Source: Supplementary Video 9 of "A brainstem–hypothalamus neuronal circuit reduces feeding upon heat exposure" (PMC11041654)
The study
The authors ask how tanycytes, cells lining the wall of the brain's third ventricle with a long basal process reaching into the tissue, take part in the response of mice to brief heat, and whether neurons signal to them.

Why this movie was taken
It belongs to a set of three on drugs that change neuronal activity: no drug (Video 7), picrotoxin alone (Video 8), and picrotoxin (100 µM) with tetrodotoxin (TTX, 5 µM; this movie). Picrotoxin blocks GABA-A receptors; TTX blocks voltage-gated sodium channels, and so action potentials. The sample is a living 300 µm coronal hypothalamic slice from a Rax-CreERT2::PC-G5-tdT mouse given tamoxifen, so tanycytes express the calcium sensor GCaMP5g (brighter when calcium rises). Only the GCaMP5g signal is shown, apparently in false colour from dark blue (low) through purple to red-orange (high). One panel, single confocal plane, 20x objective, one frame per 600 ms, played at 50 fps. No clock or scale bar is printed. The time of drug addition relative to the first frame is not stated.

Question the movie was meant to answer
What does calcium in tanycytes do over time with both drugs present?

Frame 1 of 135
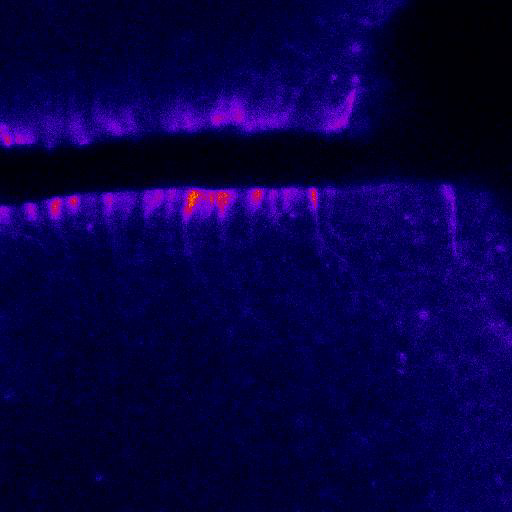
Tanycytes line both walls of the third ventricle here, with their cell bodies bordering the dark lumen and thin basal processes running into the hypothalamic parenchyma. From that position they contact cerebrospinal fluid at one end and neurons or vessels at the other. Work on tanycytes elsewhere shows that transmitters and ATP can raise their calcium, often by release from internal stores, and that gap junctions can couple neighbours (PMC6275304).

The drug pair asks how much tanycyte calcium depends on neuronal firing. Picrotoxin alone should disinhibit neurons, whereas added TTX should prevent the resulting action potentials. Calcium events that persist would point to tanycyte-intrinsic signalling or spike-independent transmitter release. Picrotoxin could also act on any GABA-A receptors the tanycytes carry themselves.

At this moment GCaMP5g signal is uneven: a few cell bodies along one wall are bright beside much dimmer neighbours, and several show a faint process trailing into the tissue. The opposite wall looks more diffuse, probably because its cells lie partly out of the focal plane. The deep parenchyma is nearly dark, as expected for a tanycyte-targeted sensor. One frame cannot separate high calcium from high sensor expression, so these bright cells may be resting or mid-transient. The set's no-drug video file carries these same images, so whether any drug is present here is uncertain, not only when it was added.

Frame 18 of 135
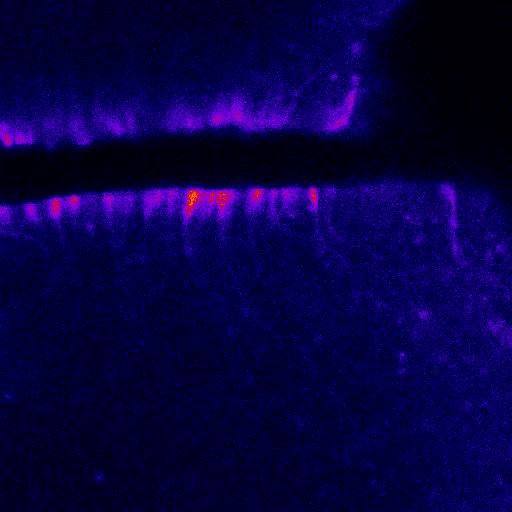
Most tanycytes hold their calcium steady over this interval of about 10 s, but a few sites on the opposite wall flash briefly. One spot there rises by nearly half for a single 0.6 s frame at frame 4, then stays faintly raised for another frame or two. A weaker rise of about a fifth follows in a different cell at frames 5 and 6. At frame 8 the edge where that wall turns away from the ventricle brightens for one frame. None of these rises travels to a neighbour or down a basal process.

The speed and small size suggest local calcium events, probably a short release or influx near one part of the cell, not the store-release transients of seconds to tens of seconds that fill a whole glial cell. The rise at frame 8 sits against the lumen, so a passing particle is also possible there.

The bright cell bodies on the near wall keep their rank and level apart from a decline of about 2% shared with the whole tissue, which weakens the idea that they were caught mid-transient. Stable differences in sensor expression, resting calcium or focal depth probably explain the pattern. Neither the flashes nor the steady level yet shows a drug effect.

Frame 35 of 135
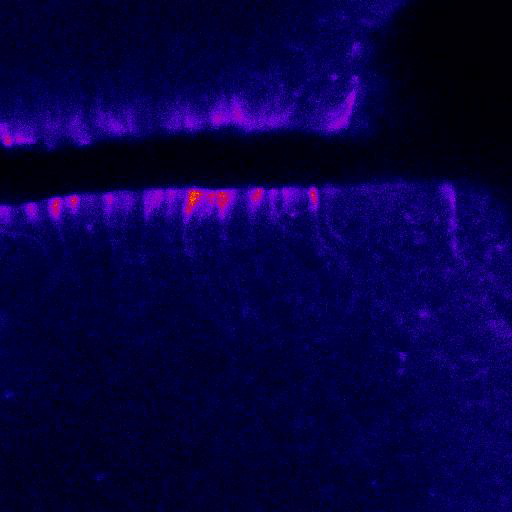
Tanycyte calcium is flat in nearly every cell body for a further 10 s or so, again with isolated one-frame exceptions. A small spot on the opposite wall rises by a little over a third at frame 19, and a punctum in the parenchyma beyond the lone tanycyte rises by about two thirds at frame 33. Each is back to its level one frame later. The brightest cell bodies keep their GCaMP5g level and rank, and the long basal process near the end of the ventricular wall shows no transient.

A punctum that flashes alone may be part of a tanycyte process cut across by the focal plane, since tanycyte processes elsewhere carry swellings and boutons (PMC7818493); its identity is a guess. If so, the process compartment can be active without the cell bodies in view joining in.

The longer steady stretch in the bright cells makes a decaying transient still less likely and favours fixed differences in sensor content, resting calcium or focal depth. The absence of a shared rise or fall, beyond a slight fade of the whole tissue, also argues against a strong, fast drug effect on all tanycytes within this window.

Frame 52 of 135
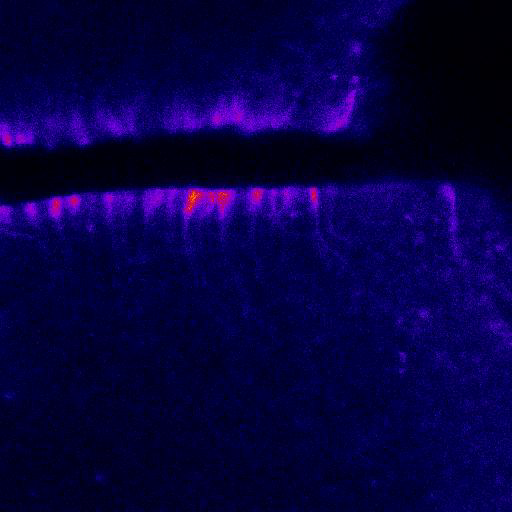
The lone tanycyte near the end of the ventricular wall produces a clear local calcium rise at its ventricular end. GCaMP5g there starts to climb at frame 49, about doubles at frame 50, and is nearly back to baseline at frame 51, so the whole event takes little more than a second. It is confined to a spot about as wide as the cell, right against the lumen. The deeper cell body and the basal process do not brighten with it, and the surrounding puncta do not change together, so a focus shift is an unlikely cause. A separate spot on the opposite wall rises by nearly half for one frame at frame 49.

A rise this short and confined probably reflects a brief opening of calcium channels or store release under the apical membrane, cleared before it can spread. Astrocytes elsewhere make comparable local events without synaptic activity, through mitochondrial release or calcium entry (PMC8533159). A bright particle touching the tip for a moment cannot be excluded from one event.

The other cell bodies remain quiet, so large whole-cell transients are absent, but the tanycytes are not silent. If TTX is present, this event did not need neuronal spikes.

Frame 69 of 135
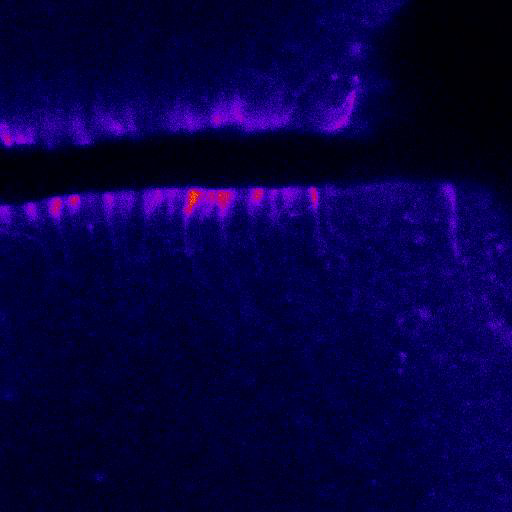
Local calcium events continue at single tanycytes. A spot at the ventricular border of the opposite wall about doubles at frame 53, is only slightly raised at frame 54, and then rests. Five seconds later the lone tanycyte's ventricular end rises again, by nearly half for one frame at frame 58. A weaker one-frame rise of about a third occurs on the opposite wall at frame 63. Each stays within one small part of one cell, and no neighbour or basal process follows.

The return of activity to the same tip of the lone tanycyte makes a chance particle less likely and favours a calcium source fixed at that site, perhaps a cluster of channels or store beneath the membrane that faces the cerebrospinal fluid.

The bright cell bodies on the near wall take no visible part and keep their rank. The whole tissue has faded by about 5% since the start, including its background, which fits mild bleaching or slow focus drift better than falling calcium. If picrotoxin is already acting, blocking GABA-A receptors is not causing a sustained calcium change in these cell bodies. If TTX is acting, these brief events are independent of spikes.

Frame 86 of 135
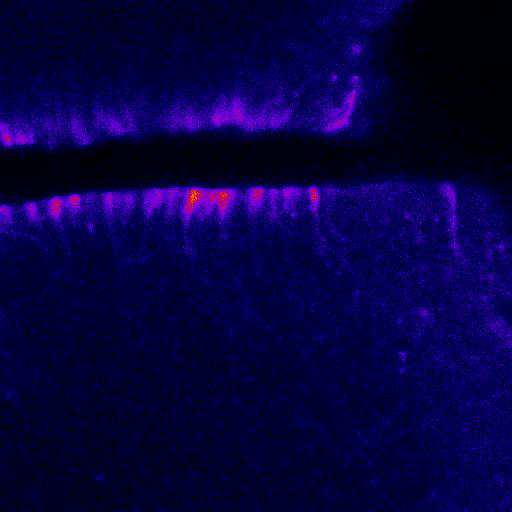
Tanycyte cell bodies are mostly quiet here, with two faint local events. A punctum in the parenchyma beyond the lone tanycyte brightens by more than half at frame 74, stays raised for one more frame and returns. The lone tanycyte's ventricular end shows a third, smaller rise of about a quarter at frame 79, roughly 12 s after its last one. The bright cell bodies and the basal processes keep their GCaMP5g pattern.

Three rises of declining size at one tip, at irregular intervals, look more like chance local openings than a paced oscillation, although three events are too few to settle it.

The events remain confined, and that says little about gap junctions: a calcium rise this small and short may never raise calcium or a diffusible messenger enough at the border to recruit a neighbour. The level of the cell bodies otherwise changes by about 1% over this interval, so nothing suggests calcium overload. If both drugs are acting, spike-independent transmitter release could drive such small events, but so could processes inside the tanycyte.

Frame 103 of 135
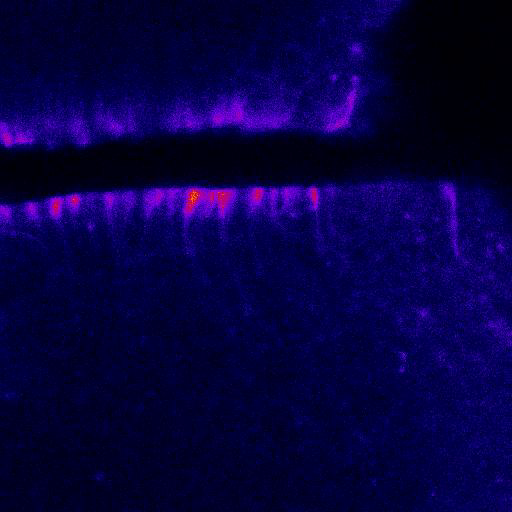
Another tanycyte on the opposite wall gives a sharp local calcium rise. A small spot at its ventricular border brightens by about 70% at frame 102 and is back at its level in the next frame, so the event lasts about a second at most. Two weaker one-frame rises, each of about a third, come earlier on that wall, at frame 92 in the brightest group and at frame 100 near its far corner. The bright cell bodies on the near wall and the basal processes show no change beyond noise.

The active spot is a new site, so these events are not peculiar to one damaged or unusual cell; several tanycytes can produce them at the end that faces the cerebrospinal fluid. They do not start together, which argues against a shared driver such as a synchronous burst of neuronal activity.

The quiet of the remaining cells has limits. GCaMP5g has only moderate calcium affinity, a 0.6 s frame can miss shorter events, and distal processes and endfeet, where some neuronal or vascular contacts probably lie, are largely too dim or out of plane to judge.

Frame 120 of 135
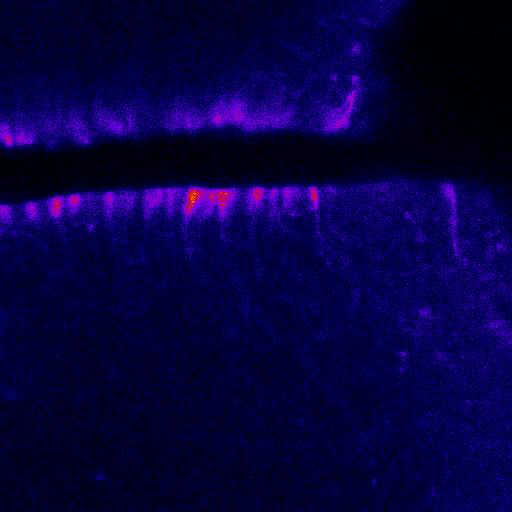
Tanycyte calcium is close to rest in this interval, with one small exception. The brightest cell body on the near wall rises by about a fifth at frame 105, is about half as raised at frame 106, and then returns. The rise covers only part of that cell and is modest, so it is less certain than the clear flashes at dimmer tips; a strong resting signal also makes a local event harder to see against it.

The rest of the near wall, the opposite wall and the lone tanycyte keep their levels and rank. The fine basal processes beside the last bright cell in the row look slightly clearer in some frames, but their signal does not rise, so noise is the likely cause.

If the rise in the brightest cell is real, its steady brightness does not mean its sensor is saturated: the cell still had room to report a further increase. The preserved resting signal and cell shape give no sign of acute tanycyte damage, such as calcium overload or swelling. The lower activity of these 10 s fits irregular, infrequent local events and needs no change in drug action.

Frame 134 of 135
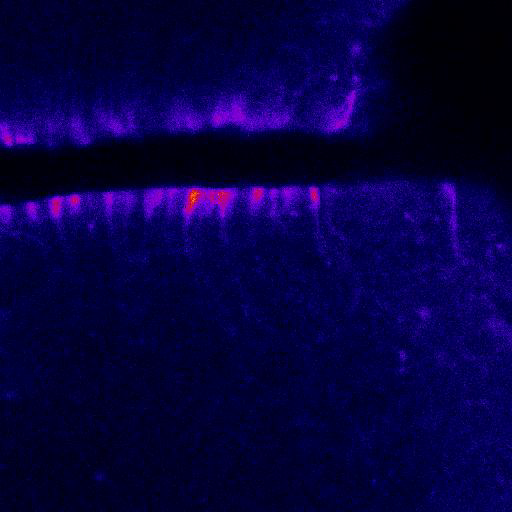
A tanycyte on the opposite wall repeats its local calcium event before the recording ends. The same spot that doubled at frame 53 rises again by about half for one frame at frame 127, some 44 s later. A parenchymal punctum beyond the lone tanycyte also brightens by over a third for one frame at frame 126. All other cell bodies on both walls and the lone tanycyte's process stay at rest, about 80 s after the first frame.

So tanycytes in this plane show sparse, local and very brief rises, mostly at ventricular ends, on a steady resting level, with no whole-cell transient, wave or shared oscillation. Sites that fire twice or more favour real, fixed calcium sources over drifting particles. If both drugs were acting, these events would be independent of spikes and insufficient to engage whole cells.

What appears to be the same slice recorded under picrotoxin alone shows about six times as many local rises in the same number of frames, some lasting several frames, so its tanycytes can respond. That recording is brighter and at a slightly different position, which inflates the difference. The contrast fits either TTX silencing the neuronal drive or this footage being the no-drug baseline, since the no-drug file has the same frames.

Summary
Tanycytes line the third ventricle, with cell bodies at the cerebrospinal fluid and basal processes reaching toward neurons and vessels. Work elsewhere shows that transmitters and ATP can raise their calcium. Picrotoxin should disinhibit neurons while TTX blocks the sodium-channel spikes that would follow, leaving tanycyte-intrinsic signalling and spike-independent release.

Over about 80 s, the tanycytes kept a steady resting calcium pattern interrupted by sparse, local flashes, most lasting one or two frames (about a second or less). The clearest were a doubling at the ventricular end of the lone tanycyte at frame 50, a doubling at a spot on the opposite wall at frame 53, and a 70% rise at another spot there at frame 102. The first site flashed again at frames 58 and 79 and the second at frame 127. A few parenchymal puncta flashed too. No rise spread to a neighbour or along a process, and no event filled a whole cell. The tissue also faded slowly by about 6%, background included, probably through bleaching or slow focus drift.

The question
In this footage, tanycyte calcium stays near a constant level with about 17 clear, brief local rises scattered across cells, and no wave, oscillation or sustained increase. In-focus cell bodies are well covered; distal processes are too faint to judge.

Which drug condition this describes is uncertain. The no-drug file of the set holds exactly the same frames, so one of the two is probably misplaced, and the two conditions cannot be compared. What appears to be the same slice under picrotoxin alone shows about 100 local rises in as many frames, some lasting several frames, though it is brighter and at a slightly different position. So these tanycytes can respond, and activity is lower here. If TTX is present, that fits neuronal spikes driving most of the activity, with a small spike-independent remainder. If this is the baseline, it shows only that picrotoxin raises activity. The original recordings would settle it.

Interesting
1. Several tanycytes flash at the end facing the cerebrospinal fluid. The rises and their return to the same sites are fairly certain; the source is not. Astrocytes elsewhere make local events without synaptic activity through mitochondrial release or calcium entry (PMC8533159). Faster imaging of the tips, with tdTomato from the same reporter (PMC4424843) to exclude movement, then removal of external calcium or store depletion, would separate entry from release.

2. A stretch of wall between the last bright cell and the lone tanycyte has little signal. It may hold ependymal cells lacking Rax, unrecombined tanycytes or cells out of plane. I am confident of the gap, unsure of its identity. A z-stack with tdTomato, then Rax, vimentin and ependymal marker staining, would test this.

3. Puncta in the parenchyma near the lone tanycyte persist, and a few flash briefly, for example at frames 33 and 74. Flashing argues against purely autofluorescent material for those few and suits boutons or swellings of tanycyte processes (PMC7818493), but my confidence is moderate. Tracing tdTomato in three dimensions with a vessel label, and imaging Cre-negative slices, would test it.

